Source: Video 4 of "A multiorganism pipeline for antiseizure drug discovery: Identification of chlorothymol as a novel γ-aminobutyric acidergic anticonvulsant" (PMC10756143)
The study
The authors test candidate antiseizure compounds in zebrafish, the nematode Caenorhabditis elegans, mouse and human brain slices, and mouse seizure models, and ask how one compound, chlorothymol, acts.

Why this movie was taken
It belongs to a pharmacological test in wild-type (N2) worms. Worms are exposed to a high concentration of chlorothymol (300 µmol/L) without any convulsant, and each is scored as paralysed or not over a 30-second interval. Here the worm is thought to have also received 10 mmol/L bicuculline methiodide, a competitive antagonist of GABA-A receptors. The file's caption says only "Video 4"; the treatment is inferred from where the text cites it. The movie is a single transmitted-light view of one worm, with no fluorescent marker, panels, labels, clock or scale bar. The small dark specks in the background are not identified. Frame interval and magnification are not stated; 901 frames, about half of them distinct.

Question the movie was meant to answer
How does a worm given both compounds behave, and does it move or stay still during the observation period?

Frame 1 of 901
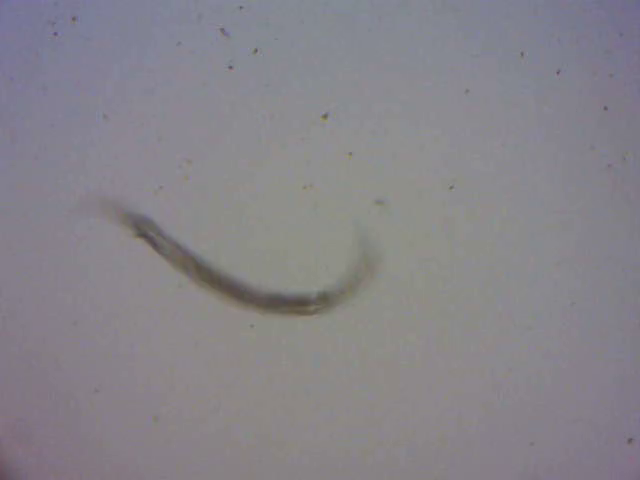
The body-wall muscle and motor circuit of a single *C. elegans* are being tested here. In this worm, cholinergic motor neurons contract muscle on one side, while GABAergic D-type neurons relax the opposite side, largely through UNC-49, a GABA-A-like chloride channel. Alternating this between dorsal and ventral sides bends the body, and in liquid a healthy worm thrashes through C-shaped bends about once or twice a second.

If chlorothymol strengthens GABA-A-type inhibition, a high dose should hold muscle relaxed and paralyse the worm. Bicuculline, probably also present, would compete with GABA and could restore movement, although the worm receptor has been reported to be rather insensitive to it. Movement would fit such a rescue, but one worm without its controls cannot prove it.

The worm now holds one broad bend, with its tapering end regions smeared and the mid-body better defined, while nearby specks stay fairly crisp. That fits a swimming stroke, in which the ends sweep fastest during the exposure, and suggests active muscle. The ends could instead be tilted out of focus, and a relaxed worm can also rest curved, so paralysis cannot yet be scored. Head and tail cannot be told apart reliably.

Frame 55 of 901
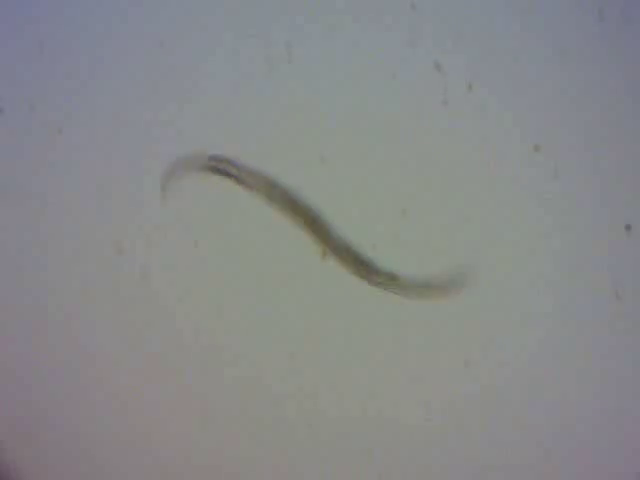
The worm is swimming, so its motor neurons and body-wall muscle are active and it is not paralysed. The bend reverses side repeatedly: the mid-body arches one way, then the other, and back again. Each new bend starts at the same end and passes along the body to the other, and the worm moves toward the end that leads. In the current frame that end has already curled the opposite way from the rest, giving an S. This rules out the resting-curve alternative from the first note.

A full cycle takes about 18 frames. If the whole movie spans the 30-second scoring period, that is about 1.6-1.7 cycles per second, close to normal thrashing.

Muscle on each side must therefore still contract and then release. The body does not visibly shorten, as it might if both sides contracted together. In other work, impaired GABA transmission lowers undulation frequency and speed in swimming worms (PMC7986531), so fast bending suggests that inhibition is neither lost nor overwhelming. That would fit bicuculline countering chlorothymol, but nothing in one worm shows it; that needs the chlorothymol-only control.

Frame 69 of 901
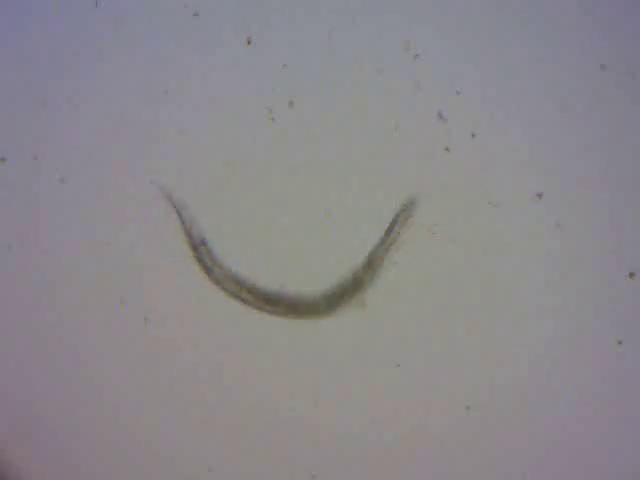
The worm's motor circuit completes a coordinated half-stroke here, again passing the bend from one end to the other. The S gives way to a full arch, then the opposite bend starts at one end, the same end that led the arch, and spreads along the body until the worm forms a full U. If it is swimming forward, that end is the head; a reversal would make it the tail, and the fine taper does not settle this.

In other work, B-type cholinergic neurons pass forward bends rearward by sensing the bend ahead of them, and similar coupling probably acts here. Both extremes are deep and roughly equal, so neither dorsal nor ventral muscle looks weak or locked. The mid-body blurs as it sweeps through the crossover. Arch to U takes about nine frames, consistent with the earlier rate estimate and its assumed timing, and with no sign of paralysis.

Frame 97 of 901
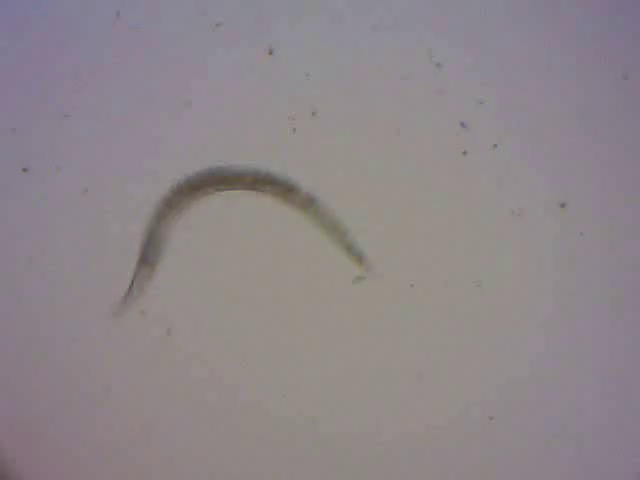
The motor circuit is repeating its swimming rhythm and turning it into net propulsion. The body passes from U to arch, back to U and to arch again, and each successive bend appears first at the same end before spreading along the body. Matching postures recur about 19 frames apart, or about 1.6 cycles per second on the assumed 30-second duration.

Relative to the background specks, the worm advances toward that leading end by roughly a tenth to a fifth of its length per cycle. A travelling wave produces this by pushing fluid the opposite way, though local flow could contribute. Sustained travel this way would suggest forward swimming, but backward swimming follows the same rule with the tail leading, so head and tail remain unresolved.

Regular alternation requires muscle to be both excited and released on each side in turn. Chlorothymol, if present, is therefore not holding this muscle relaxed; whether bicuculline is the reason cannot be told from this worm alone.

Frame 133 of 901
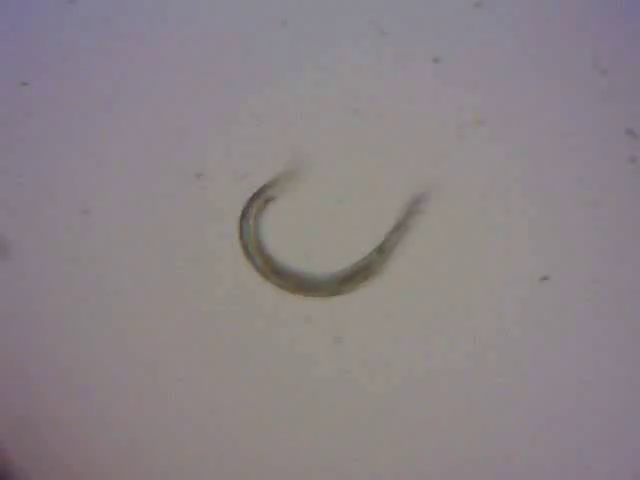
The motor circuit completes one more regular stroke, then makes an unusually deep and slow bend, so the rhythm is flexible but not lost. The worm goes from arch to U and back to arch in about 18 frames, as before. In the next U, the same end leads again but keeps curling, until the body turns through about 225 degrees, against 110-140 degrees in the strokes before. This half-stroke is still in progress about 18 frames after the arch, when another arch was due, although the leading end has just begun to open again.

The first stroke still carries the worm past the specks toward its leading end, but travel nearly stops while the deep bend forms.

Muscle on the inner side of the bend is probably staying active longer and contracting harder before the opposite side takes over. In other work, deep, lopsided bends accompany turns or changes of direction, so this may be steering. Chlorothymol prolonging inhibition is also possible, but one slow half-stroke cannot show that, and it is not paralysis.

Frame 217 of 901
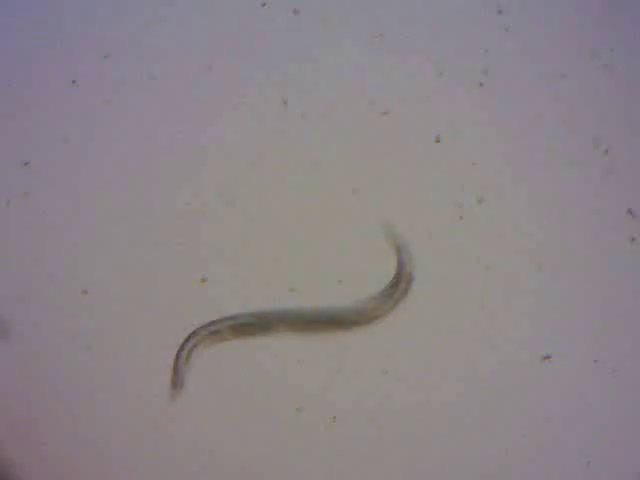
The motor circuit breaks off regular swimming for a run of deep turns, all curling to the same side. After the first deep bend opens, the worm makes one arch and then a second, tighter C whose ends almost meet. It springs open with its long axis swung by about a right angle, makes a brief opposite bend, and then curls into a loop in which the leading tip reaches and crosses the trailing end. By now the loop has reopened into an S at a new angle. The end that led before still starts every bend. Each of these two cycles takes about 38 frames, twice the usual length, because the deep bends last 26-29 frames while the opposite bends take only 10-12, and the worm gains almost no ground.

This resembles repeated omega turns and favours steering as the reason for the first deep bend. In other work, tyramine promotes such turns partly by reducing GABA release onto ventral muscle, which lets the head close onto the ventral side (PMC3614513). If the same applies here, the favoured side would be ventral, but that is a guess. The muscle both contracts deeply and lets go, so the loops are neither paralysis nor a locked spasm, although a drug effect that weakens release on one side cannot be excluded.

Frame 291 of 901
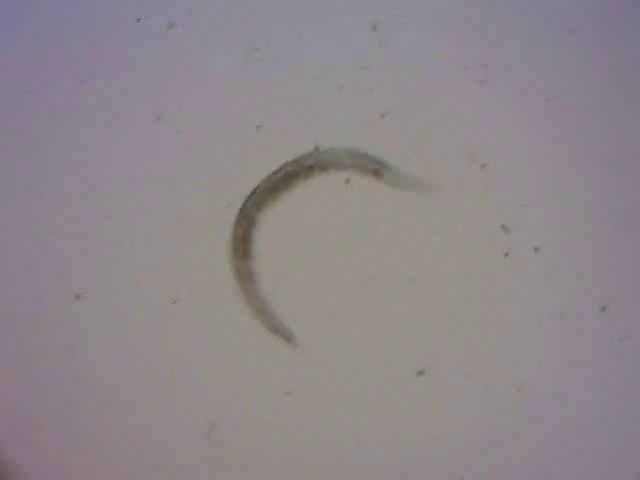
The motor circuit has gone back from turning to sustained swimming on a new course, roughly 125 degrees away from the one before the turns. The first cycle after the loop takes about 20 frames, and the beat then settles at 18-20, about the rate before the turns. The body alternates between S-shapes and deep bends on both sides, and each bend again starts at the end that led before and passes rearward.

Relative to the background specks, the worm advances toward that blurred, paler-tipped end by about a third of its length between two nearly matching arches 37 frames apart, an interval that holds two full cycles.

Progress per cycle is therefore about the same as before the turns, which favours brief steering over progressive drug-induced slowing. Dorsal and ventral muscle still excite and relax in sequence, with no paralysis about a third of the way through.

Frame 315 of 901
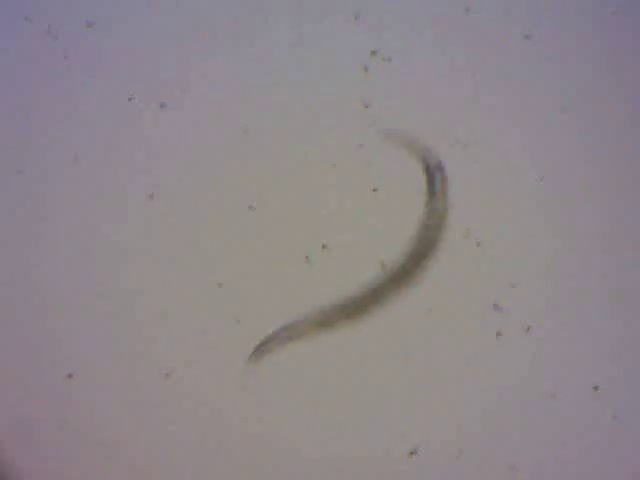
The motor circuit keeps up its coordinated swimming, with an unchanged rhythm and wave direction. From an arch, the advancing, pale-tipped end reverses its bend first while the rest of the body still holds the old one. The new bend then spreads rearward to form the opposite arch, and the next bend repeats this. A similar arch returns after 16 frames, but its bend has not yet reached the trailing end, so a full cycle takes about 18 frames.

Relative to the specks, the worm gains about 0.15 of its length between the two arches, so bending still yields thrust. Each body region must contract and release on time on both sides, with no sign of progressive weakening or a locked side. This supports brief steering earlier and scores as moving, but does not show that bicuculline is responsible.

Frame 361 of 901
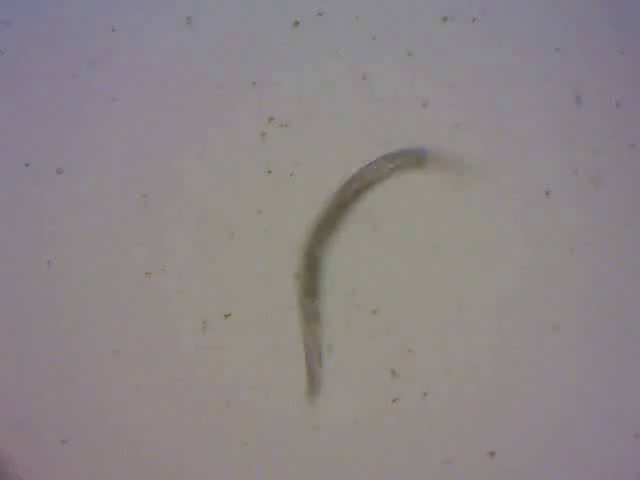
The motor circuit holds a steady swimming gait here, with no sign that drive is running down. From the arch, the leading end reverses its bend while the trailing end still keeps the old one. Moments later that new bend has reached the rear half, and the leading tip is already turning the other way. Nearly the same arch returns after 38 frames, with an opposite and a matching bend in between, so two cycles of about 19 frames fit, as before.

Front and rear therefore bend to opposite sides at once, which requires locally timed excitation and release. Uniformly relaxed muscle, or muscle contracted on both sides, could not do this. Between the matching arches the worm gains roughly 0.3 body lengths past the specks toward its leading end, so thrust per cycle is also unchanged.

About 40% through, any drug effect looks stable rather than building up, though exposure time before filming is unknown.

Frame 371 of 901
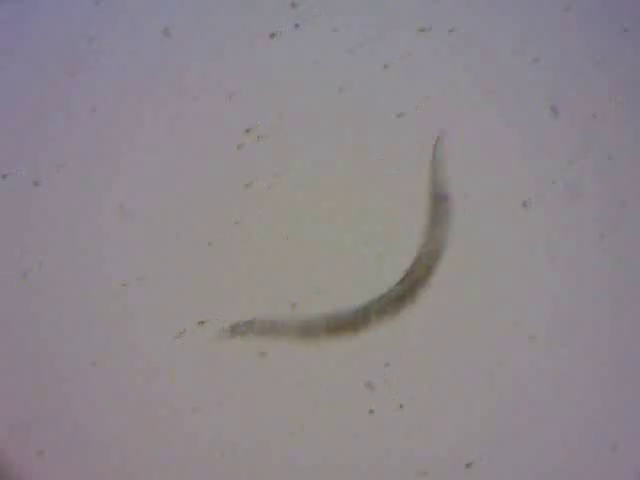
The motor circuit drives another half-stroke, and the handover between the two sides can be followed along the body. The old bend is still arriving at the trailing end, which curls inward to complete the arch, just before the leading end swings the opposite way. The new bend then takes over the mid-body while the trailing tip briefly keeps a remnant of the old curve. By now most of the body forms the opposite U, but the trailing part has only straightened.

Each segment's muscle must therefore release and its opposite contract slightly later than in the segment ahead. Arch to U takes about eight to ten frames, matching the earlier cycle, so release from contraction is not visibly delayed.

The leading end is pale for about a sixth of the body and then meets darker tissue abruptly, as a clear pharynx meets granular intestine. It is therefore probably the head, which makes this ordinary forward swimming, driven mainly by B-type cholinergic neurons in other work.

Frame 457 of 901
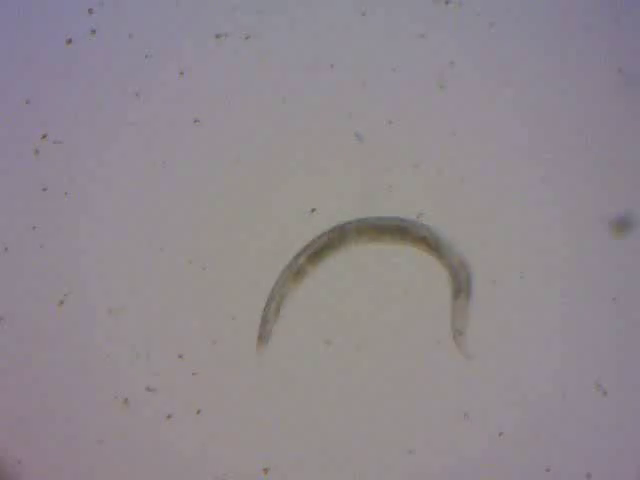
The motor circuit keeps the same swimming rhythm almost to the halfway point of the recording, with no clear sign of fatigue or growing inhibition. It completes about four and a half cycles, most of them 17-20 frames long, with bends passing from the pale leading end rearward each time; only the latest is slightly longer, at about 21 frames. The worm gains about 0.6 body lengths past the specks, or 0.13 per cycle.

The bends are somewhat deeper on one side, and the course veers by about 40 degrees toward that side, so the worm is probably steering gently by contracting one side more than the other.

In the current arch nearly the whole body bends one way, so muscle along one side is contracted while the opposite side yields. After the preceding U, this shows that release still works on both sides.

The leading end narrows to a fine tip but stays clear and sharply bounded from the dark tissue behind it, which still favours the head.

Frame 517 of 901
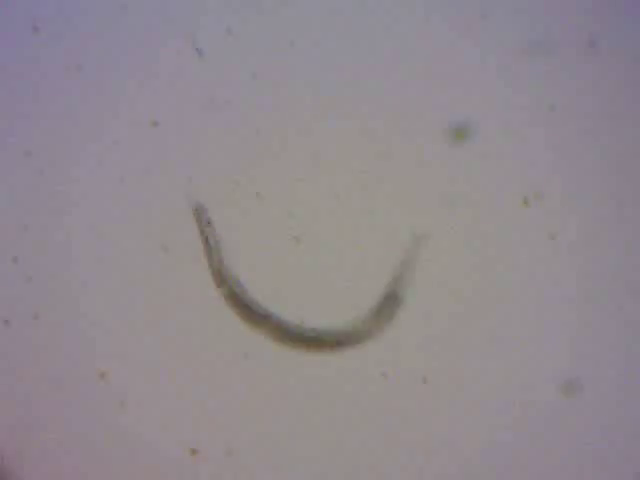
The motor circuit has slowed its beat. Each of the roughly two and a half cycles since the last note takes 22-26 frames instead of about 18, or about 1.2-1.4 per second on the assumed timing. The strokes also vary. In the first, the leading end hooks tightly while the mid-body stays nearly straight; its tip looks short and dark for a few frames, so the front of the body may have bent partly toward or away from the viewer. A later bend is deep and lasts about 15 frames. Both sides still release and contract in sequence, from the leading end rearward. This may be normal variation, fatigue or mild drug slowing.

The worm still gains about 0.4 of its length past the specks toward the pale end, so thrust per cycle holds, and its course keeps veering to the same side as before.

The pale leading portion, about a sixth of the body, ends abruptly at dark tissue, as a clear pharynx meets granular intestine. This favours the head leading in ordinary forward swimming.

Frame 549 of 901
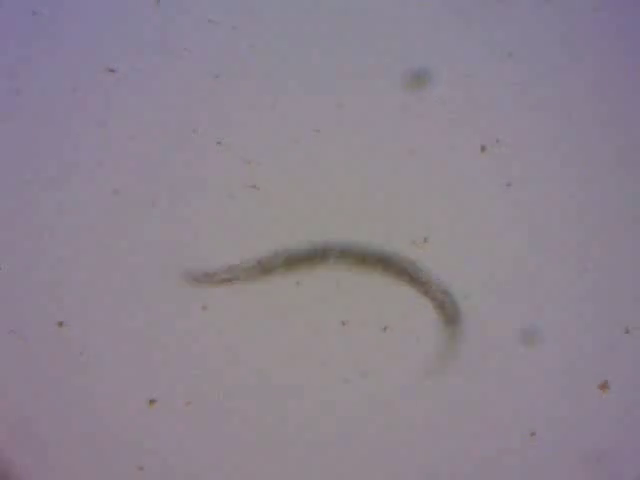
The motor circuit is still swimming with a clean wave, at the same slowed beat. From the U, the pale leading end reverses first, giving an S and then a full arch. The next bend starts at that end while the rear still holds the arch, and the cycle repeats. A cycle takes about 24 frames, or about 1.25 per second on the assumed timing, so the slowing has lasted for several strokes.

Mild fatigue, a behavioural shift or drug-strengthened inhibition could each lengthen the cycle. The bends stay deep and alternate, and the worm gains about a fifth of its length past the specks per cycle, so muscle output is not visibly failing and it scores as moving.

The abrupt pale-to-dark boundary persists at the leading end, still favouring a head, though the trailing end now also looks partly translucent.

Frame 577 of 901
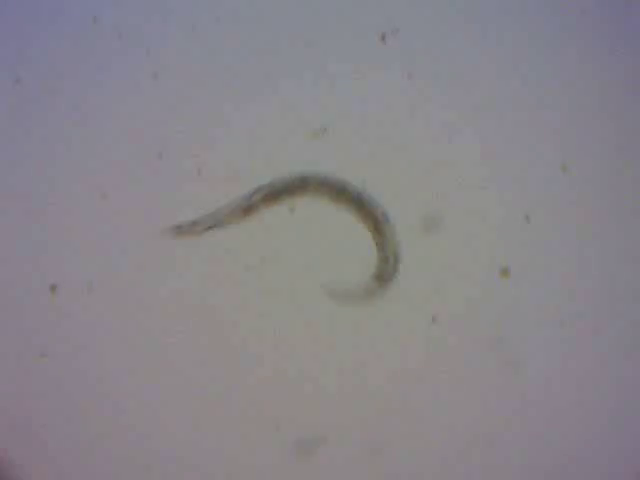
The motor circuit is still sending bends from the leading end rearward at a slow beat. The arch reaches the rear as the leading end straightens and curls the other way. That bend then fills the body as a U, before the leading end reverses again. A closely similar posture returns after about 26 frames, roughly 1.15 cycles per second on the assumed timing, only slightly slower than the strokes before.

Both half-strokes last about 12-13 frames, so neither side looks selectively slow to release. The worm still gains about a quarter of its length past the specks in the cycle, so slower beating has not clearly cost it speed. That makes failing muscle output less likely and suggests a change in rhythm, although mild fatigue or drug-strengthened inhibition remains possible.

The leading end now hooks more tightly than at the matching stage of the previous cycle, while the trailing end has yet to follow. This could start a turn or be one deeper stroke. The worm is not paralysed.

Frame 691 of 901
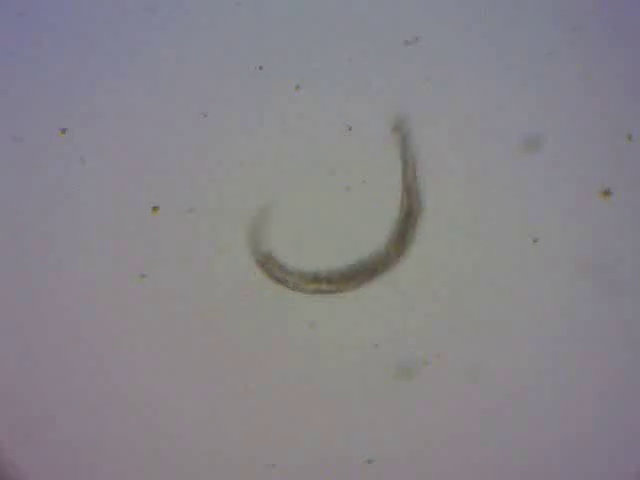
The motor circuit makes a second bout of turning, with three successive loops that all curl to the same side as the earlier one. The tight hook of the last note leads straight into the first: the head end curls back until its tip nearly meets the trailing end, then swings out and straightens. After a brief, shallow bend the other way, the body closes again, and the leading tip crosses the trailing end. Another brief opposite bend follows, then a third loop with the ends crossing. The worm has since made one opposite bend and is now curling to the favoured side again. Cycles last 32-43 frames, mainly because the deep bends take 22-32 frames while the opposite bends take only about 10, and net travel falls to about 0.3 body lengths over the whole bout.

Each loop reopens into an S, so the muscle that made these extreme contractions still releases. Repeated one-sided, omega-like steering is the simplest reading. A lasting imbalance of excitation or inhibition between the two sides, from either drug, is also possible and cannot be judged without controls.

The pale end, still sharply bounded by darker tissue, leads throughout and now faces nearly opposite to its earlier course. The worm is not paralysed.

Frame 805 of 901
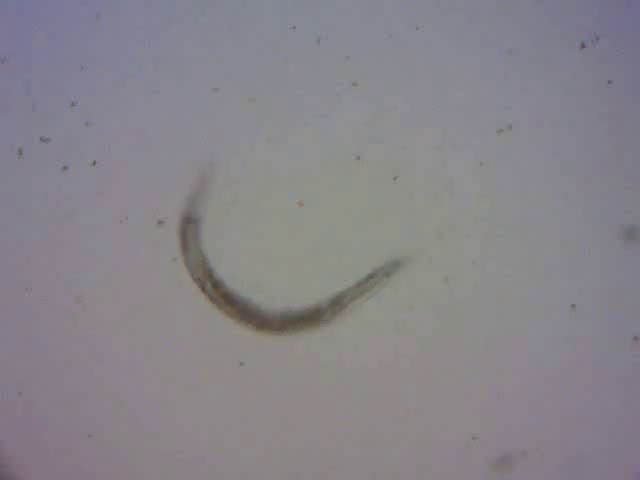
The motor circuit closes one more deep bend and then returns to regular, faster swimming on a new course. The U of the last note keeps curling until the body is an almost closed C, with its ends close together, before the head end swings out again. The next bend to that side is still deep, but each one after it is shallower, so the turning bout fades and does not stop abruptly. The first cycle takes 30 frames or slightly more, and the beat then quickens to 17-23 frames, or about 1.3-1.8 per second on the assumed timing.

With ordinary bends restored, travel recovers: in the last three cycles the worm gains about 0.4 body lengths past the specks toward its pale end, on a course nearly opposite to the one before the loops. Each bend still starts at that end and passes rearward.

The slowing was therefore temporary, which argues against progressive fatigue or steadily deepening inhibition. Bends remain deeper on the side used for the loops, so the circuit still favours it. The worm scores as moving.

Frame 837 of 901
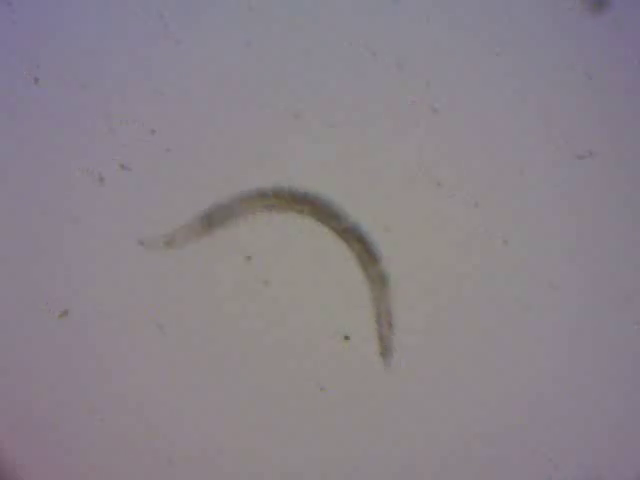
The motor circuit completes about one and a half full strokes here. The body goes from U through an S to an arch, back to U and to arch. Both the U and the arch return after about 21 frames, or roughly 1.4 cycles per second on the assumed timing. That is faster than the slow phase but still short of the early rhythm.

At each crossover the leading end has already reversed while the trailing end keeps the old bend, so excitation and release still pass rearward. The worm gains roughly a tenth of its length or slightly more past the specks per cycle, much as it did early on.

The latest arch is shallower than the one before, probably ordinary stroke variation. The partial recovery of the beat argues against steadily deepening inhibition or fatigue; whether bicuculline maintains this movement remains untested here.

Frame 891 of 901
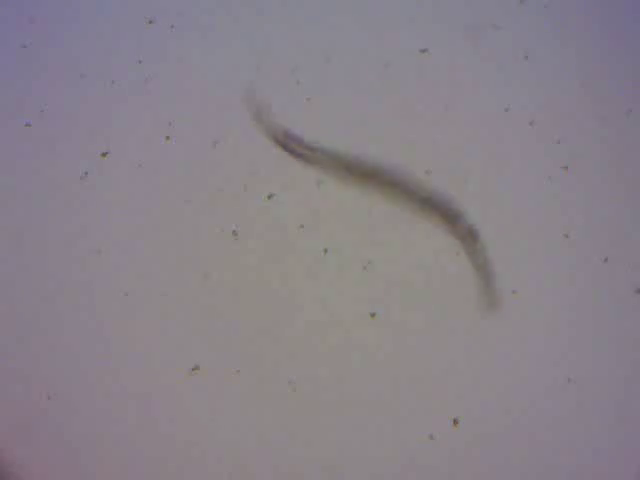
The motor circuit is still swimming almost to the end of the recording, but its strokes deepen and slow again. A U of ordinary depth is followed by an arch that bends the body through about 205 degrees, the deepest on that side so far. The next U starts shallow and then closes into a deep C of about 240 degrees before the leading end reverses. Cycles lengthen from about 18 frames to 24-29, so the faster beat was not a steady new rate.

This time both sides are involved: the arch, the C and the following arch each last about 13-15 frames, against 9-10 just before. Muscle on each side therefore stays active longer in turn, which fits deeper strokes better than a selective failure to release on one side. The course swings by about 40 degrees toward the side of the deeper bend, so this is probably steering again; a drug effect is possible. The bend then clears from front to rear, leaving an S, so nothing is locked.

The worm still gains roughly a third of its length past the specks. It scores as moving, not paralysed, which is compatible with bicuculline opposing chlorothymol but, without the chlorothymol-only control, does not demonstrate it.

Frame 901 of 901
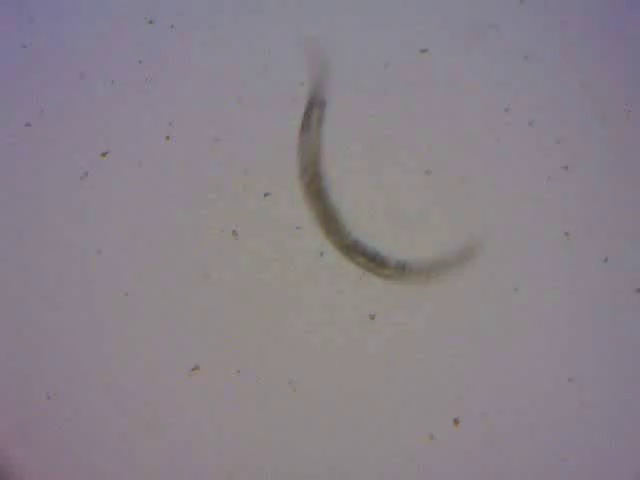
The motor circuit ends the recording in mid-stroke, having bent the whole body one way and begun to let it go. From the S, the new bend spreads from the leading end while the trailing end keeps the old one, and within about five frames the body forms a deep C. It changes little for about three frames, with only the trailing end still curling inward. The leading end then swings outward, so muscle there is releasing while the rear is still bending. This short dwell is probably an ordinary stroke turnaround, as release follows promptly, and it gives no sign of locked contraction or paralysis.

The pale leading end still meets dark tissue abruptly, and the same end has led every stroke. That makes it probably the head and this forward swimming, although no mouth or vulva can be seen to confirm it.

The worm scores as moving throughout. That is compatible with bicuculline opposing chlorothymol, but attributing the movement to it requires the chlorothymol-only control and confirmation of this worm's treatment.

